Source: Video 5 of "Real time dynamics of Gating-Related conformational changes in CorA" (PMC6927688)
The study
The authors use high-speed atomic force microscopy (HS-AFM) to watch single CorA channels at different Mg2+ concentrations. CorA is a five-subunit Mg2+ channel; Mg2+ passes through it and also binds between its intracellular domains as a ligand. Wild-type Thermotoga maritima CorA was purified and reconstituted into lipid membranes adsorbed on mica; there are no cells.

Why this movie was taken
It is one of the time-lapse recordings of a densely packed CorA membrane patch, apparently seen from the intracellular face, during Mg2+ depletion. The printed label reads 10mM Mg2+ in the first frame and 0mM Mg2+ in the last; Mg2+ was lowered by adding EDTA to the imaging fluid. Single panel. Colour is surface height, not fluorescence: dark is low, bright is high, full range 5 nm. Stated full scan 100 nm, 200 pixels, 1 frame per second; the file is 150 x 150 pixels and may be cropped, so use the printed 10 nm scale bar. The experiment covers about 30 min; no clock is visible in the two frames seen, and many file frames are repeats.

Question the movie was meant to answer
Does the shape, height or movement of the channels differ as Mg2+ is removed, and if so, how and when?

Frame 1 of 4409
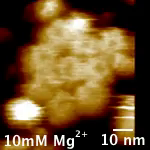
CorA is a homopentameric Mg2+ channel. Each subunit contributes two transmembrane helices, which line and support the pore, and a large intracellular domain joined to it by a long stalk helix. Structural work shows that Mg2+ bound between neighbouring intracellular domains holds the five subunits in a symmetric, closed arrangement. When intracellular Mg2+ falls, these sites empty, the subunits can move apart, and the channel becomes able to conduct, so Mg2+ restrains its own entry. Here EDTA will strip that ligand away, testing whether the channels change shape, height or mobility as the clamp is lost.

At 10 mM Mg2+, the sites should be largely occupied. The channels sit packed together in a patch about 55 nm wide, and several show a raised rim around a central depression, roughly 13–16 nm from their neighbours. This fits intracellular domains surrounding the pore axis, of similar height in the upper and middle patch. Channels at the lower edge appear lower and less defined; I cannot tell whether that is conformation or looser support. Individual subunits and fivefold symmetry are not clearly resolved, and one frame cannot show whether the channels are still. The much taller masses beside the patch are probably aggregates or adsorbed material.

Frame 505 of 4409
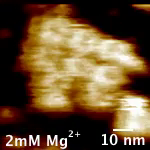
EDTA has now been added once, and free Mg2+ has dropped to 2 mM, close to the low-millimolar range in which other work places CorA's regulatory affinity, so some intersubunit sites are probably emptying. The channels did not respond by losing their rims at once: roughly five per scan could be recognised at 10 mM and about three after the addition, with many scans overlapping. They still hold together as one crowded patch, but its left edge has become notched and its gaps changed repeatedly, including before the label left 10 mM. Channels therefore shift against their neighbours even when Mg2+ is plentiful, and that movement alone is not evidence of gating.

In this frame the rims look uneven and streaked, and parts of the patch stand taller than at 10 mM, most clearly the upper-right channels. Looser subunits could cause this, but so could lateral motion during the scan or a shift in height levelling, since the neighbouring mass also looks taller. A channel at the lower edge did show a clear ring while still at 10 mM, so the poor definition noted there was not fixed. The tall mass near the lower left came and went, fitting loosely adsorbed material.

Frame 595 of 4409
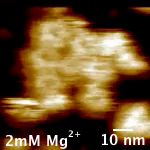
At 2 mM Mg2+, the channels keep rearranging while at least some retain their closed-looking ring of intracellular domains. The channel at the upper left again has a rim around a central depression, and another ring is discernible near the lower left. The blurred rims noted earlier were therefore at least partly transient, which weakens looser subunits as their explanation. Brief reversible excursions of single subunits remain possible, but would be hard to separate from motion during the scan.

The clearest activity is between channels. The low gap separating the lower two groups narrowed and then reopened, and another opened among the channels above it, so neighbours are probably held by weak, shifting contacts. The right-hand channels look tall again after a flatter spell, so this height change is not a lasting response to Mg2+. Streaked, tall material has returned beside the lower left edge, probably loosely held and moved by the tip.

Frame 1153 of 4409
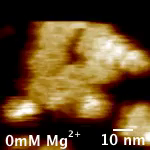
EDTA was added a second time and the 0 mM Mg2+ label has only just appeared, probably seconds ago, so the intersubunit sites may still be emptying. The left and lower channels have lost the clear rims that several kept through the 2 mM period and form a flatter, finely streaked surface. Loosened subunits moving faster than the scan could produce this, and cryo-EM of Mg2+-free CorA shows asymmetric, dilated arrangements (PMC8865849). Few rims have been visible since this addition, but a few scans cannot establish a new state, since rims blurred and recovered before.

The channels had already changed height at 2 mM: the patch, and above all its upper-right channels, rose by roughly 1 nm while the separate lower-right mass did not, then fell back partly as EDTA arrived. This could be domains lifting before Mg2+ was gone, although levelling remains possible. The packing was also mobile. A bay in the left edge opened and refilled at least nine times. While it was open the centre was filled, and a channel-sized central gap could appear only when it was refilled, as now. Probably a channel shuttles between edge and interior, swapping places with a vacancy.

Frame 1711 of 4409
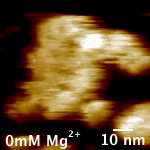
With the label at 0 mM throughout, the channels remain attached as one patch but keep trading neighbours, so Mg2+ between subunits is evidently not needed to keep the patch together. The left bay and the central gap alternated several times, almost never open together, and in the longest spell the bay could hold at least one channel and left the upper-left channel joined mainly along its right side. The bay has now refilled while the free space below the right-hand arm has deepened. Vacancies probably pass through the patch as channels slide, as they did at 2 mM.

Within channels, rims were fewer than at 2 mM but far from absent. Midway through, while the bay stood open, the upper-left, central and lower-left channels all showed clear rims around central depressions, before most blurred again; the upper-left channel keeps a faint one. Rim loss is therefore neither uniform nor permanent, weakening my suggestion of a lasting new state. Subunits may be fluctuating between looser and ring-like arrangements, though sliding during the scan also blurs rims. A very tall feature between the upper groups, present for much of the interval, could be a raised domain or adsorbed protein.

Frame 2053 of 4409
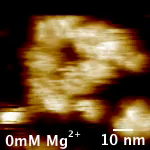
With 0 mM Mg2+ throughout, several channels still form ring-like arrangements, about as often as they did at 2 mM, so losing the ligand does not abolish this shape. The left-middle channel, flat and blurred before, showed a rim around a central depression that persisted while its neighbours rearranged, and has now blurred again; the upper-left channel again has a faint central dip. This further undercuts my idea that widespread rim loss marks the Mg2+-free state. Fluctuation between ring-like and looser arrangements fits better, though motion during the scan could still account for the blurring.

The patch kept reorganising. Channels first came to occupy the space below the right-hand arm, then the left bay reopened for a spell and refilled, opening only briefly after that. With the left edge filled, a central vacancy opened and closed about ten times and is present now, roughly 10–14 nm across, the room needed for one channel. The lower-right channel also faded from its place and returned. At the lower left, a tall crescent appeared more than once and broke up. At over 20 nm long it probably spans more than one channel, so it need not be an opened pentamer; loosely adsorbed material may have contributed.

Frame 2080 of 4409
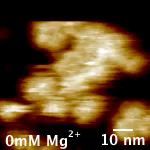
With Mg2+ still at 0 mM, the channels go on exchanging places. The central vacancy closed abruptly as a bay opened in the left edge, most simply because the left-middle channel slid inward. This supports the edge-to-interior shuttling suggested earlier, with the vacancy resting for a while before moving on. Streaks at the bay's lower margin suggest that a loosely held channel is moving there faster than the scan. The lower-right channel or mass also vanished and returned, and so seems weakly attached.

With few neighbours left, the upper-left channel formed a clear rim around a central depression, now fainter. A lower-left channel also looked ring-like before becoming narrower and taller. Ring-like shapes therefore still recur without the ligand. A raised diagonal ridge has appeared from the lower centre toward the right-hand arm. At over 20 nm long it probably spans at least two channels; raised domains of neighbouring subunits could produce it, but so could channels crowding or sliding during the scan.

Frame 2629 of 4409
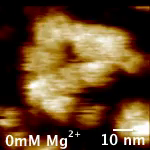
The Mg2+-free channels keep redistributing the free space in the patch by opening one place at a time. The left bay opened and refilled about eight times and the central vacancy came and went still more often, yet the two were almost never open together, which supports exchange between edge and interior. In nearly half of the scans neither was open and only small gaps remained, so small shifts by several neighbours probably also divide the same free area. The central vacancy is open now, roughly 11–13 nm across and so about one channel in size.

The upper-left channel showed a clear central depression more than once before blurring again, and a lower-left channel formed a clear ring while the bay was open, so ring-like arrangements still recur without bound ligand. The diagonal ridge broke into separate rounded domains, favouring brief crowding or sliding over a stable conformation. The lower-right channel, round earlier, is now low and streaked, probably because it is weakly held and moves during the scan, although loosened intracellular domains could look similar. Still, most of the patch remains connected despite Mg2+ depletion.

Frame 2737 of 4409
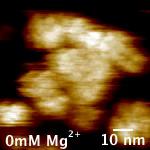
The Mg2+-free channels can nearly part from the patch and rejoin it, so their contacts seem weak and reversible even without ligand. The channel at the tip of the right-hand arm became a separate rounded domain about 13–15 nm wide, roughly one pentamer, joined at most by a narrow bridge, then merged back. In some scans its edge looked lobed, tempting to read as five subunits, but the lobes were not regular enough to establish that. A shallow, off-centre dip came and went without a lasting rim, so crowding alone cannot explain missing rims, although subunit fluctuation or the channel's motion could.

Clear rims have become scarce across the whole patch, to between one and two per scan. The lower-right channel briefly rose to its neighbours' height and packed against them before becoming low and streaked again. That reversibility favours changing support or mobility over a permanent conformational change. The central vacancy closed while the left edge was still filled, and only afterwards did a deep bay open there, so free space need not move in one step. The middle channels now form a broad, nearly featureless domain, and a shallow groove separates them from the lower-left group. Faint dimples appeared at the lower left, but pore axes and gaps between channels cannot be told apart there.

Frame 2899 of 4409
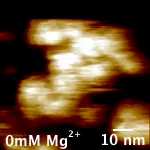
The Mg2+-free channels still pass between ring-like and uneven outlines. The lower-left channel formed a clear ring about 15 nm wide, roughly one pentamer, around a central depression while standing lower than the tall middle channels. It lost the ring, became narrower and taller on one side, showed a weaker ring again, and is now rounded but unevenly raised; a lower-middle channel was briefly ring-like too. Intracellular domains moving apart and back together could do this, although sliding or tilting remains possible. The rings show again that bound ligand is not essential for this shape.

The middle channels' featureless surface was also temporary. Within a few seconds the upper and middle channels all became much taller, many saturating the height scale, and resolved into tall domains around small pits; they now form raised blocks separated by a slanting groove. Such a sudden, shared rise is weak evidence for a conformational change, because the separate lower-right mass rose at the same moment, as a levelling shift would produce. Meanwhile the left bay stayed open, while the lower-middle channel apparently shifted toward the lower-left group, closing that groove and leaving more free space on its right. The tall lower-left mass came and went, fitting loose adsorption.

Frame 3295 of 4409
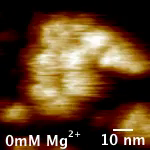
Without Mg2+, the CorA channels switch between compact packing and an arrangement around a central vacancy. The left bay refilled early and stayed filled, while a vacancy roughly one channel wide opened and closed in the centre about eight times and is closed now. Free area now lies on the right, beneath the arm, where a deep bay has formed. Channels therefore need not leave the left edge to fill the centre; several small shifts probably open and close the space together.

The lower-right channel twice rose toward its neighbours' height, then streaked and is now almost gone from that place; it probably slid away or moves too fast to trace. The middle channels lost their exceptional height as the interval began, together with the separate mass, so it was not a lasting Mg2+-free conformation. Raised domains now surround a narrow groove about 12–16 nm apart, close to the original channel spacing, so they are more likely neighbouring pentamers than separated subunits. The upper-left channel shows only irregular dimples. Throughout the interval clear rims averaged about one per scan or fewer, well below the first part of the 0 mM period. This more persistent loss suits flexible, uneven subunits, but blurred edges leave subunit motion and sliding hard to separate.

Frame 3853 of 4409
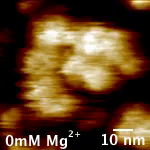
Without Mg2+, individual CorA channels still change height and outline independently of their neighbours. The upper-left channel alternated between a flat, rounded disc and a single tall peak several times and is now peaked off-centre. The middle channels stayed tall during its later flattening, so a shift in height levelling is an unlikely cause. Subunits moving asymmetrically once their Mg2+ clamp is lost would fit, but tilting or tip contact could also raise one side. Clear rims were absent from many scans.

The patch again moved free space around. A central vacancy persisted early, then closed before a deep left bay formed, which fits inward sliding. That bay lasted, with brief refills, for about a quarter of the interval; two shorter openings and a last momentary one followed, and it is now filled with a small vacancy back in the centre. The lower-right site was occupied for most of the first long bay and then emptied. The new left-middle occupant stands low, with a faint central dip. Two tall middle domains about 15 nm apart, probably neighbouring pentamers, have drawn away from the streaked lower-left channels, opening a groove, yet the patch remains connected.

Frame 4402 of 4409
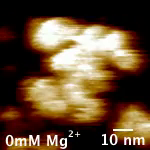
The Mg2+-free channels kept closing the free space at their centre by opening the left edge, so packing stays reversible to the end. A brief left bay was followed by a long one, during which the middle channels met the lower-left group and left the upper-left channel nearly separate as a rounded domain. The left edge then refilled and a roughly channel-sized central vacancy formed, only to close again as the bay reopened. Channels reoccupied the lower-right site just before that reopening, probably as middle channels slid down, so the inward move of the left-middle channel cannot have started it.

The upper channels now stand exceptionally tall, as they also did during the long bay, while the lower ones and the separate lower-right mass do not. Loosened intracellular domains could rise this way, and losing left-hand neighbours might let them, but uneven levelling during the scan could too, and their height saturates the scale, which may hide central depressions. Overall, clear rims became gradually scarcer after Mg2+ loss, with about half of the late scans showing none, while outlines varied between peaks and discs, consistent with flexible subunits. Channel sliding occurred at every Mg2+ level, so it cannot itself report gating.

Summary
CorA is a five-subunit Mg2+ channel. Structural work shows that Mg2+ bound between its intracellular domains holds the subunits in a symmetric, closed ring; losing Mg2+ frees them to move, so the ion limits its own entry. At 10 mM Mg2+, packed channels showed rims around central depressions, about five recognisable per scan, and already shifted against one another. EDTA was added near frame 300 (label 2 mM from 329) and again near 1105 (0 mM from 1137). Rims fell only modestly at 2 mM, to about three or four per scan, while the patch grew taller. They dipped after the second addition, recovered to the 2 mM level between about frames 1711 and 2200, and became persistently scarce after about frame 2630, when outlines varied between uneven blocks, flat discs and peaks. Throughout 0 mM, channels moved free space between a left bay, a channel-sized central vacancy and the right side, yet most stayed connected. The experiment lasted about 30 min, but without a clock only the order of events is secure.

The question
The movie answers partly. Shape differs, and the change is gradual and delayed: clear rims averaged about five per scan at 10 mM, three to four at 2 mM, two to three in the first part of 0 mM and fewer than one after frame 2700, when isolated rings still recurred. The delay from the 0 mM label to the lasting loss is roughly 10 min if the file is evenly paced. This fits flexible subunits better than one immediate, fixed open shape. Height rose by about 1 nm at 2 mM while the separate mass did not, fell partly after the second EDTA addition, and later came in spells; the spell starting near frame 2793 was shared by the separate mass and so may be levelling. Lateral movement occurred at every Mg2+ level, and successive scans were about equally similar throughout, so no lasting speeding up is evident. Another cluster at 10 mM kept its rims over about 32 s (Video 7), and another patch just after depletion showed few (Video 8), which supports the direction. Subunits were not reliably resolved, sliding blurs rims, tip change over 30 min was not excluded, and there was no matched long 10 mM recording or Mg2+ return, so causation and gating remain unproven.

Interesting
1. After about frame 800, when the left bay was open the centre was nearly always filled, and a central vacancy about the size of one channel formed only when the left edge was occupied. Channels probably hop into single vacancies, with smaller shared shifts in between. Weak protein or lipid contacts, or confinement by a membrane edge, could hold the patch together. I am confident of the alternation and cohesion, not their cause. Tracking labelled channels while varying lipid composition, salt and packing density would test it.

2. Ring-like channels recur at 0 mM for much of the movie before becoming scarce. Unliganded CorA may revisit near-symmetric arrangements, or residual Mg2+ may leave slowly. Neutron scattering found closely similar average shapes with and without Mg2+, which led its authors to propose symmetric and asymmetric states in exchange in both conditions (PMC8865849). Recurrence is fairly certain; fivefold symmetry is not. Faster line scans over single channels, ligand-site mutants, excess EDTA and Mg2+ add-back would separate these options.

3. Late in the movie, the upper-left and middle channels stood about 0.5 nm taller when the left bay was open than when it was filled; earlier in 0 mM the bay made no difference to their height. Flexible intracellular domains might rise when neighbours leave, coupling one channel's shape to the next. My confidence is low, because uneven levelling could produce the same pattern. Repeating scans with rotated direction, lower force and a flat height reference, then correlating heights against neighbour distance in dense and sparse patches, would test it.

